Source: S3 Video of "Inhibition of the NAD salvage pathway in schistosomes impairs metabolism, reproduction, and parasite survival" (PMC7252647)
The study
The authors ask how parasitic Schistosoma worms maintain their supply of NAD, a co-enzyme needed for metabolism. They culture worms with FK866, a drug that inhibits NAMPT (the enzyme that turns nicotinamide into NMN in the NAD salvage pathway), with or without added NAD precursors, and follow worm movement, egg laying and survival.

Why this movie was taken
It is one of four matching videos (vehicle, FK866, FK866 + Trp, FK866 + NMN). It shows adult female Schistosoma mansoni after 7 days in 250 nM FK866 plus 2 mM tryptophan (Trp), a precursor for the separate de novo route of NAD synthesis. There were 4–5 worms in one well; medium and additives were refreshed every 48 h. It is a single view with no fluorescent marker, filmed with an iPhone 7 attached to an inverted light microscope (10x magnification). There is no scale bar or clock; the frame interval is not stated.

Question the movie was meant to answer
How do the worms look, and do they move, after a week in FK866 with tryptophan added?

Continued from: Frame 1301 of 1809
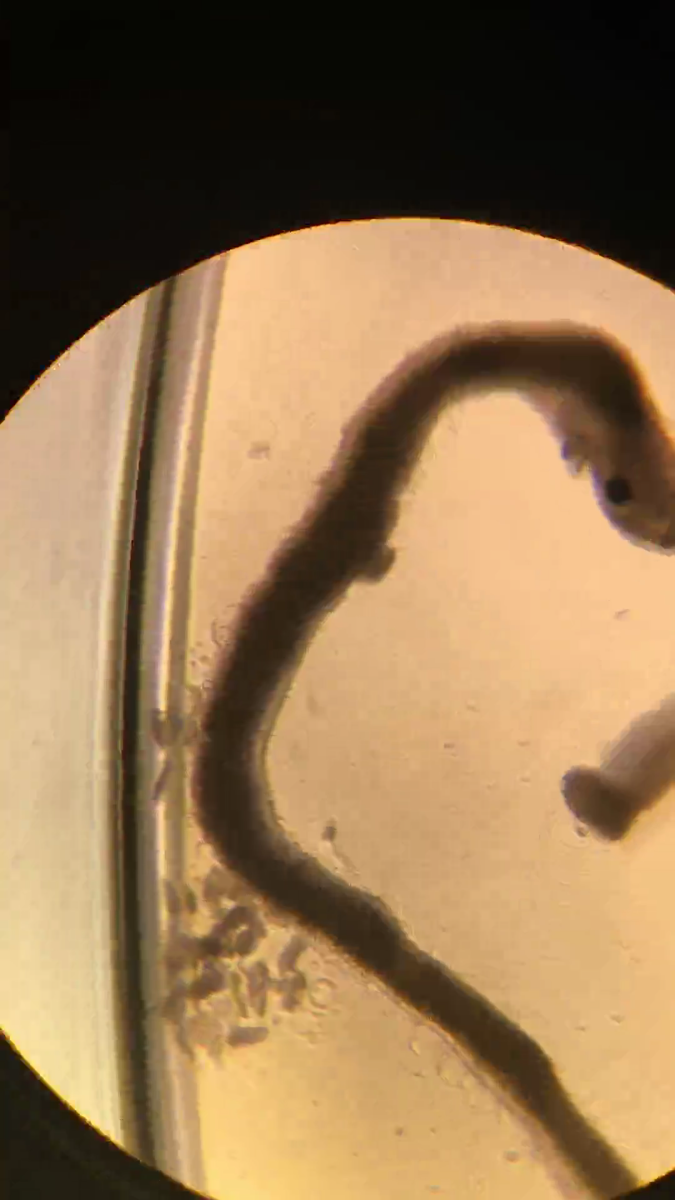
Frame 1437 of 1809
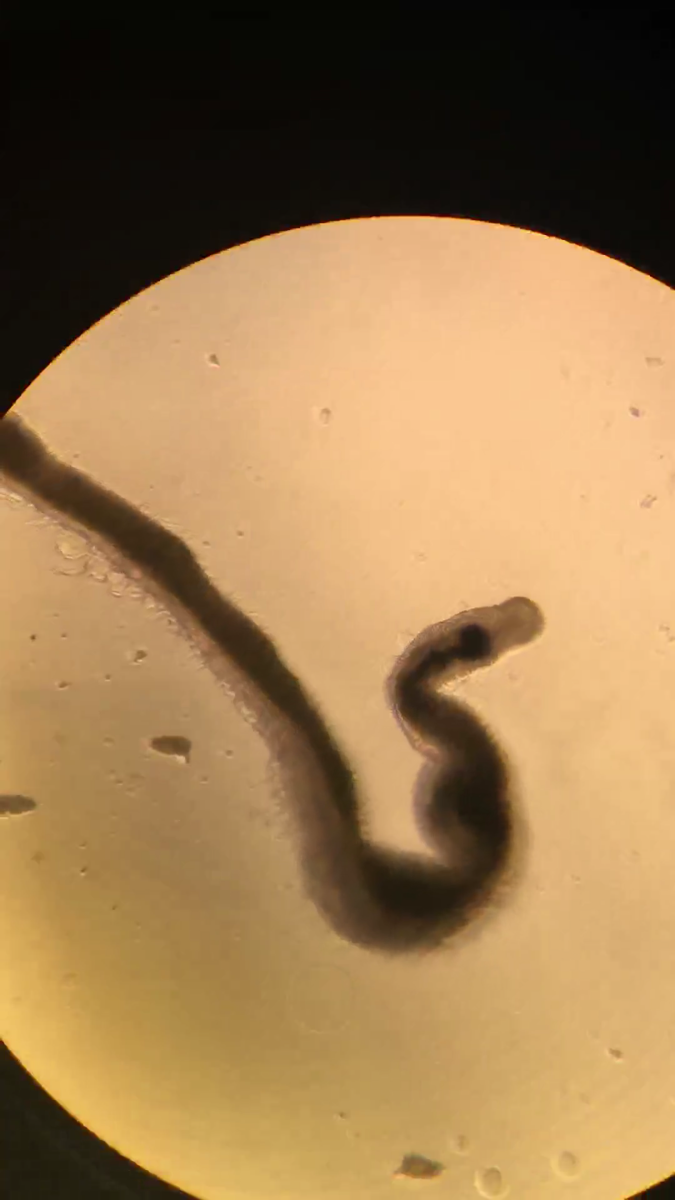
The long worm's bends stay unchanged, but its rear is not quite motionless, and the looped worm beside it still shifts. Early on, the looped worm's pale end swings past the long worm's unchanged knob and dark spot, and its dark stub lengthens back into a narrow tip, while its loop comes to be seen nearly edge-on. Tip and loop changing together fit my earlier guess of a limp body rolling, but reversible active shortening of the tip remains possible.

The long worm's tail matches the one in the opening view: the pigment column ends in a dense ball short of a pale, rounded tip. In the later part, with the well almost still, the tail and U-bend slide past debris by a little under half the tail's width, with kink and pigment ball holding their places on the body. That is passive drift, with no peristalsis visible in muscle or gut.

Toward the U-bend, dark tissue is confined to the inner side and a pale band widens along the outer flank. Swelling or vitelline loss could explain this, although defocus blurs the bend. Vesicles line the same flank farther forward, so surface damage and immobility coexist in this worm.

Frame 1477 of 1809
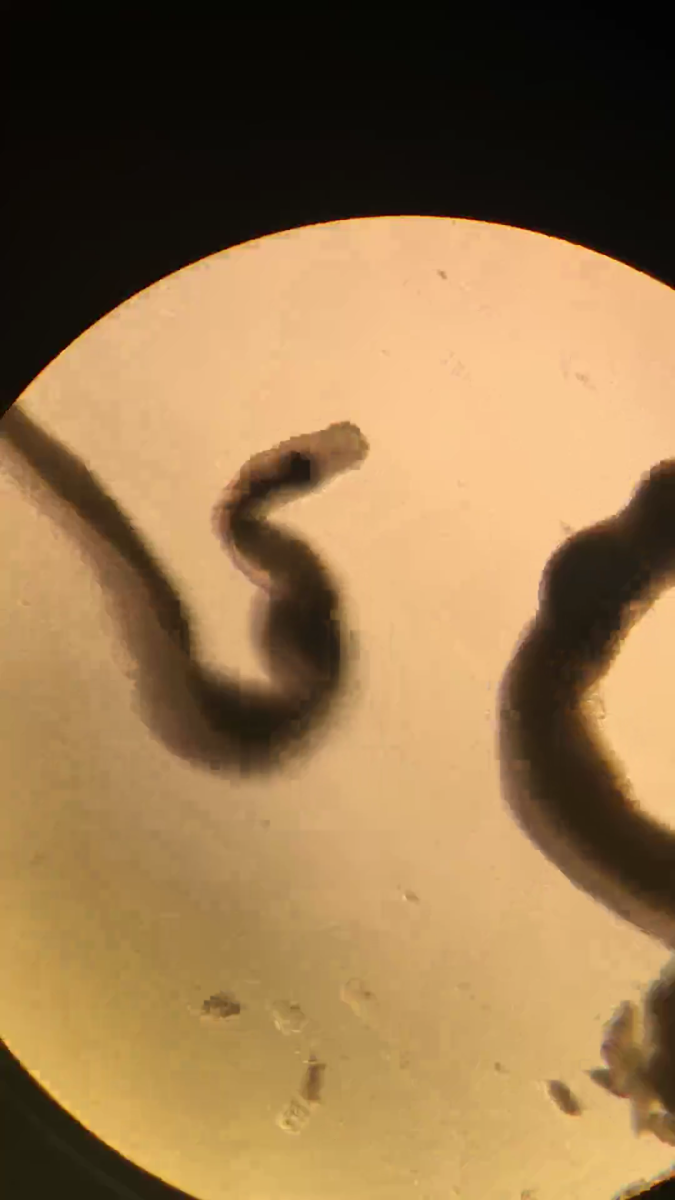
The long worm's rear keeps drifting slightly but still shows no contraction. While the well is almost still, its tail and U-bend slide together past stationary debris in the same direction as before, with the kink and gut ball keeping their places. Medium flow or a pull from farther forward could shift a limp body this way, whereas tail muscle would be expected to alter the bends or local width. The pigment ball also holds its position against the pale tip, so no gut churning is visible.

As the well moves, a thicker, more opaque worm appears in a broad arc, with a blunt swelling and a thin, pale outer rim. It may be the coiled worm seen earlier, but this view is too short to judge its motility. Ragged flakes cling to a dark body nearby, possibly shed tegument or stuck debris. Pale ovals lying loose nearby could be eggs, though no spine is resolved.

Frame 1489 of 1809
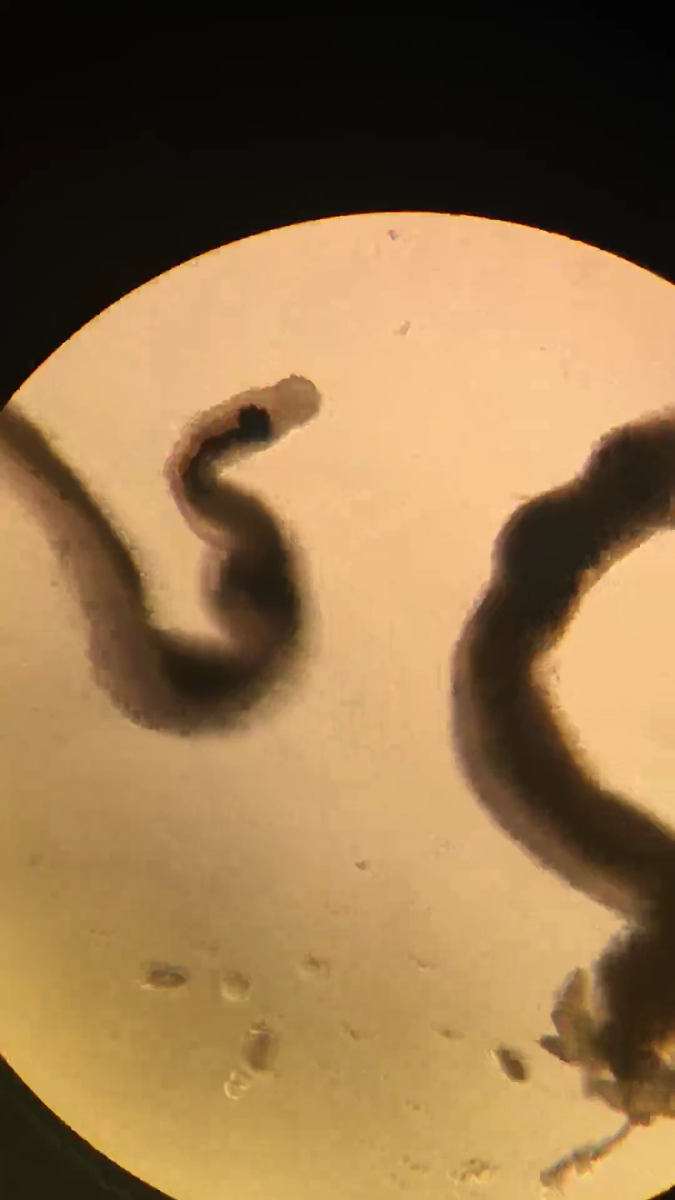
The worms still show no contraction, and the opaque worm gets its first, brief motility test: its broad arc, sharp inner elbow, knob and waist keep their relative shape as the well is moved. The small tail displacement relative to debris comes with refocusing, so I would not read it as movement of the worm.

The tail's pigment ball now sharpens into an irregular clump, consistent with compacted haemozoin sitting undisturbed in the blind gut. The opaque worm's swelling is not a blunt end, as I implied, but a bulge with more body beyond it. At its other side, the arc meets the dark, flake-covered mass, so the two may be one worm, though overlap is possible. Those flakes and clear material at the elbow fit patchy tegument loss.

The loose ovals span about two-fifths of this thick worm's width. Their size does not argue against eggs: the vehicle-treated well holds ovals of the same length, and in other work *S. mansoni* eggs laid in culture grow by about a third between days 3 and 6 (PMC7613829).

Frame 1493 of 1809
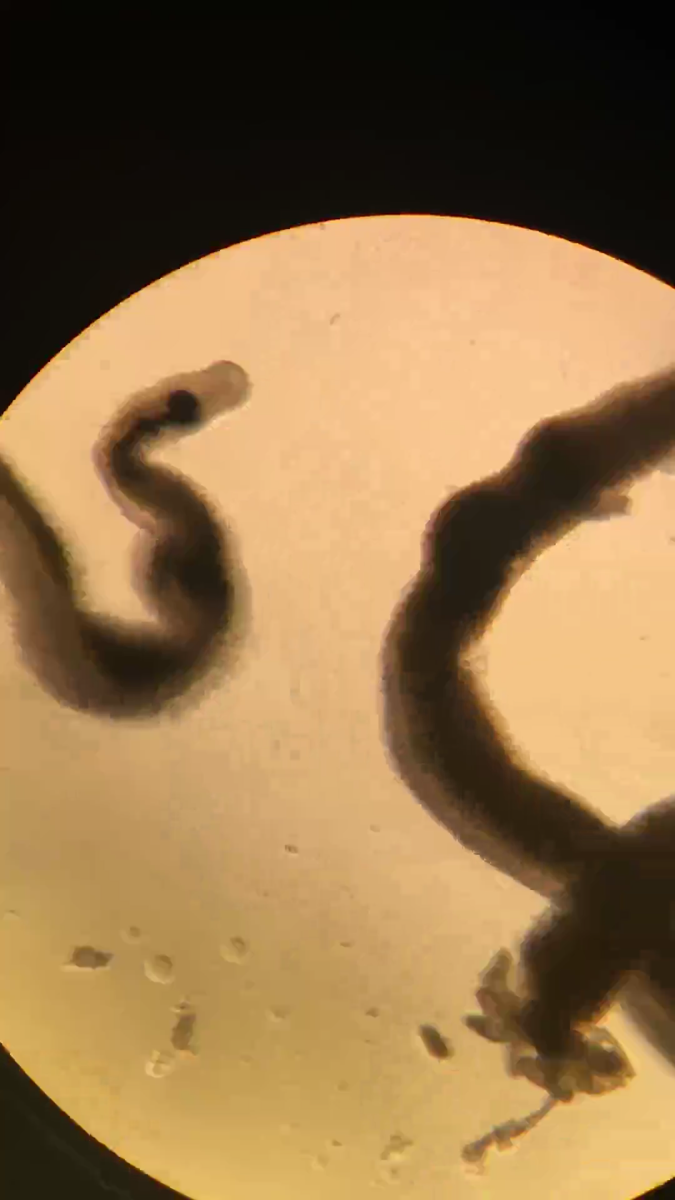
The worms still show no contraction; over these few frames the well moves and both bodies shift by about the same amount as the loose debris. The opaque worm's two knobs keep their spacing, and its inner elbow keeps its bend, with the clear vesicles in that elbow holding their place, as attached blebs would.

More of this worm is now in view, including a small peg of material on its inner flank beyond the elbow. Two knobs, peg and elbow match the knobby worm seen about 1,200 frames ago, so I now favour that identity over my earlier suggestion that it was the coiled worm. Its swellings have therefore probably persisted, favouring fixed contraction or local distension over peristalsis.

The arc meets several dark limbs at a crossing, so it overlaps another body or its own loop. Flakes and a thread cluster on one limb. Several flakes have oval outlines about as long as the loose ovals, so some may be stuck eggs or shells, and others shed tegument or trapped debris.

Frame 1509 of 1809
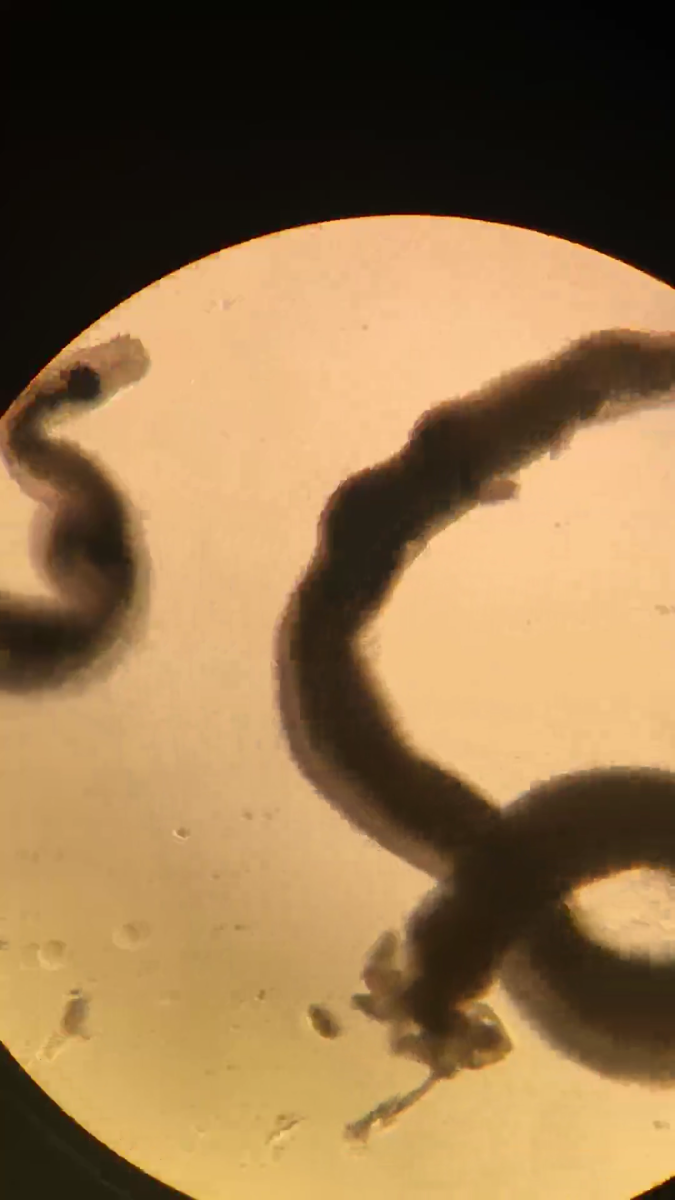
The worms show no contraction in this interval, which includes a short, clean test. For about eight frames the well is almost still, and the opaque worm's knobs, elbow and pale outer rim, like the neighbour's tail and gut ball, stay put. When the well then moves, worms and loose debris shift together. The pause is too brief to rule out rare twitches.

The opaque worm's crossing now opens into a ring. Its arc probably passes through the crossing, loops round and returns to the flake-covered stump, although a second body is still possible. The stump also carries a thread, but it is thick, dark and fringed with flakes, unlike the thin, pale curl with a thread seen around frames 381–593. That curl belongs to a different worm, so threads and stuck material occur on more than one animal.

Granular, clear material lies inside the ring, and clear blebs or film still fill the elbow. Shed tegument may collect in these folds, where an actively writhing worm would be more likely to disperse it.

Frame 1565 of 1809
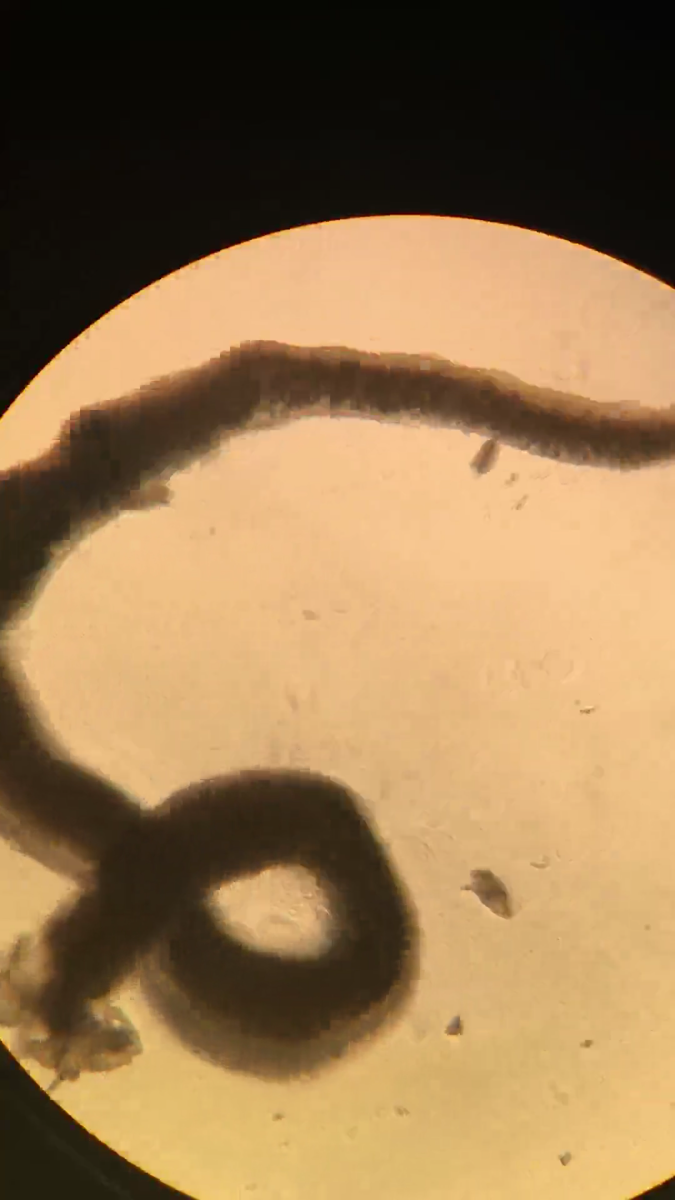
The knobby worm stays still through a longer clean test: the well barely moves for nearly thirty frames, and its knobs, elbow and loop hold their shape and distance from debris. When the well shifts before and after this pause, worm and debris move together. Working body-wall muscle would be expected to ripple or loosen so tight a coil, so a fixed posture from paralysis fits better, though infrequent twitches could still be missed.

The closed ring is now fully in view, and its continuous outline makes a single animal more likely: the arc runs into the crossing, rounds the ring and returns to the flake-covered end. In the other direction, the worm narrows into a smoother stretch where a dark, serrated core, probably gut and vitelline tissue, lies under a paler outer rim. Internal organisation therefore persists beside ragged surface damage. Blebs at the elbow and granular material inside the ring stay put, consistent with attached or trapped tegument.

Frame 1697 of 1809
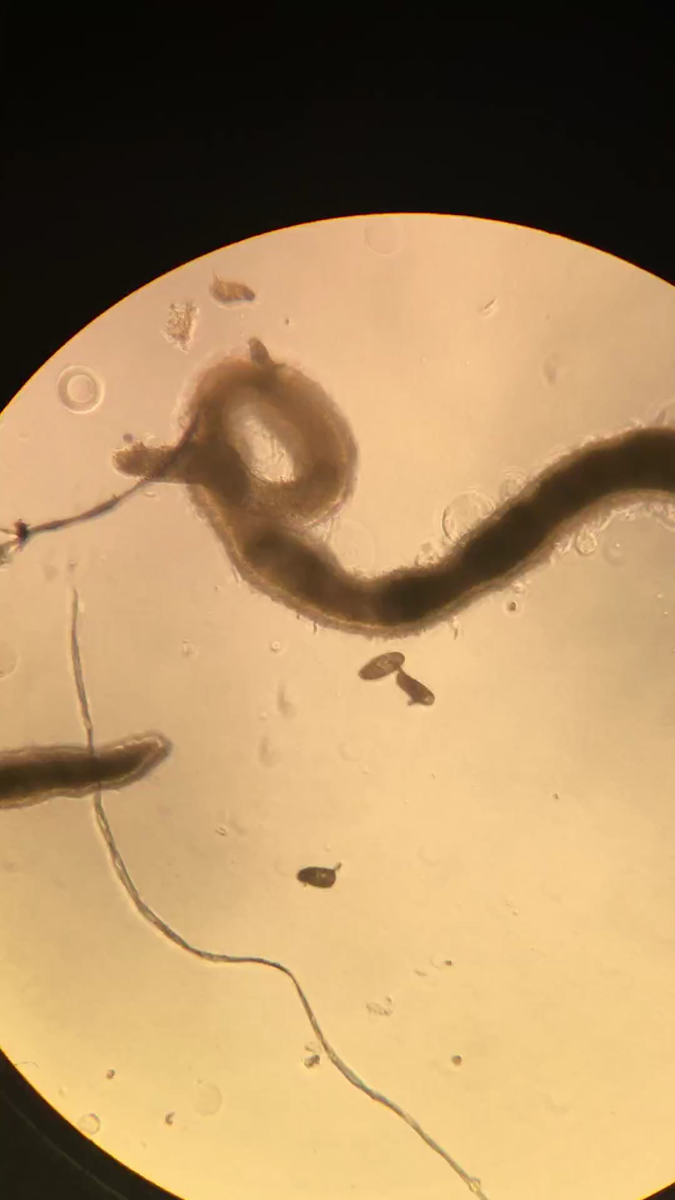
The worms still show no contraction. In the final stretch the well is almost still, and the knobby worm's tip and the loose debris keep their places. While the well moved before that, the tip kept its crossing with a loose fibre, so this was passive transport.

The knobby worm's smooth stretch tapers to this tip, and dark contents extend close to its pale rim, as expected where the blind caecum runs toward the tail. Its edge here is fairly intact.

The dark worm last followed around frames 437–593 is back, with the same pale curl, frayed stump and clinging thread. Its curl has held its form for more than 1,000 frames, yet its trunk now lies about a body width nearer a pair of loose ovals, so it has swung without uncoiling. At the end the curl stays put while the trunk creeps slightly past debris. Its trunk carries a shaggy fringe and clear vesicles, including a large one, so tegument blebbing is uneven between animals. Dark blocks separated by a paler gap may be segmented gut pigment or patchy vitelline tissue.

One dark oval has a small spur near one end, like the lateral spine of an *S. mansoni* egg, which strengthens the egg reading. It shows past laying at most.

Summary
Schistosome movement depends on nerve-driven muscle and ATP. Adult worms make much of that ATP by glycolysis, which stalls without NAD⁺. FK866 blocks NAD recycling through NAMPT, and tryptophan can help only if the worm can convert it to NAD.

No clear contraction or travelling peristaltic wave appears in any worm. The long worm's tail keeps its U-bend, kink and gut pigment ball from frame 1 to frame 1489, though it was out of view for much of that time and drifts slowly around frames 1405–1453. The coiled worm holds its shape while the well is nearly still (frames 1037–1065), as does the knobby worm (frames 1533–1561). Other bodies drift, pivot or fold (frames 1–113, 593–1005, 1273–1365), mostly as limp bodies would in moving medium, although weak active bending is not excluded. In the last stretch (frames 1697–1809), with the well still, the dark worm's trunk sweeps about half a body width toward loose ovals. Curl, bend and trunk turn together by about 7° around the stump where the thread clings, as a limp, anchored body would.

The tegument carries clear vesicles and ragged fringes in patches, while gut pigment and probable vitelline tissue remain organised (frame 381). The worms are therefore intact in outline but apparently paralysed, with surface damage.

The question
The movie answers this largely. After a week in FK866 plus tryptophan, the worms keep their body form but look damaged, with blebs, ragged tegument and local swellings (frames 1, 1089, 1697). They show no definite active movement. The best evidence is the nearly still periods at frames 1037–1065, 1533–1561 and 1677–1809, and the postures that match more than 1,000 frames apart in the long, knobby and dark, curled worms.

The companion movies sharpen this. In vehicle and in FK866 plus NMN, a worm's front end bends and stretches visibly within about ten frames, so pauses of about thirty frames here should have caught such movement. In FK866 alone, the worms are similarly dark, blebbed and still. Tryptophan therefore does not visibly protect motility in this well. Only 4–5 worms in one well per group were filmed, the frame interval is unknown, rare twitches could be missed, immobility does not prove death, and NAD was not measured here.

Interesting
1. Clear vesicles crowd some stretches of tegument while others stay smooth (frames 381, 1697). Local failure of ATP-dependent ion and membrane control could cause this. I am fairly confident of the patchiness, but not of the cause. Time-lapse with a membrane-impermeant dye and electron microscopy, alongside ATP and NAD assays, would test it.

2. The knobby worm's swellings persist unchanged from frame 289 to frame 1565, and several pale, one-sided pockets in another worm do not travel (frames 593–1005). They could be fixed contraction, fluid accumulation or vitelline loss, and my confidence in any one is low. Sections, with actin and vitelline staining, would separate these. A muscle relaxant or depolarising stimulus would show whether muscle still responds.

3. Small dark ovals, one with a spur, lie near the worms from early on (frames 146, 1697). They are probably eggs, and they are about as long as those in the vehicle movie, so their size gives no sign of a drug effect on the eggshell. They suggest that laying began before paralysis. I am fairly confident of the identification, but not of when they were laid. Daily egg counts and eggshell autofluorescence would test this.

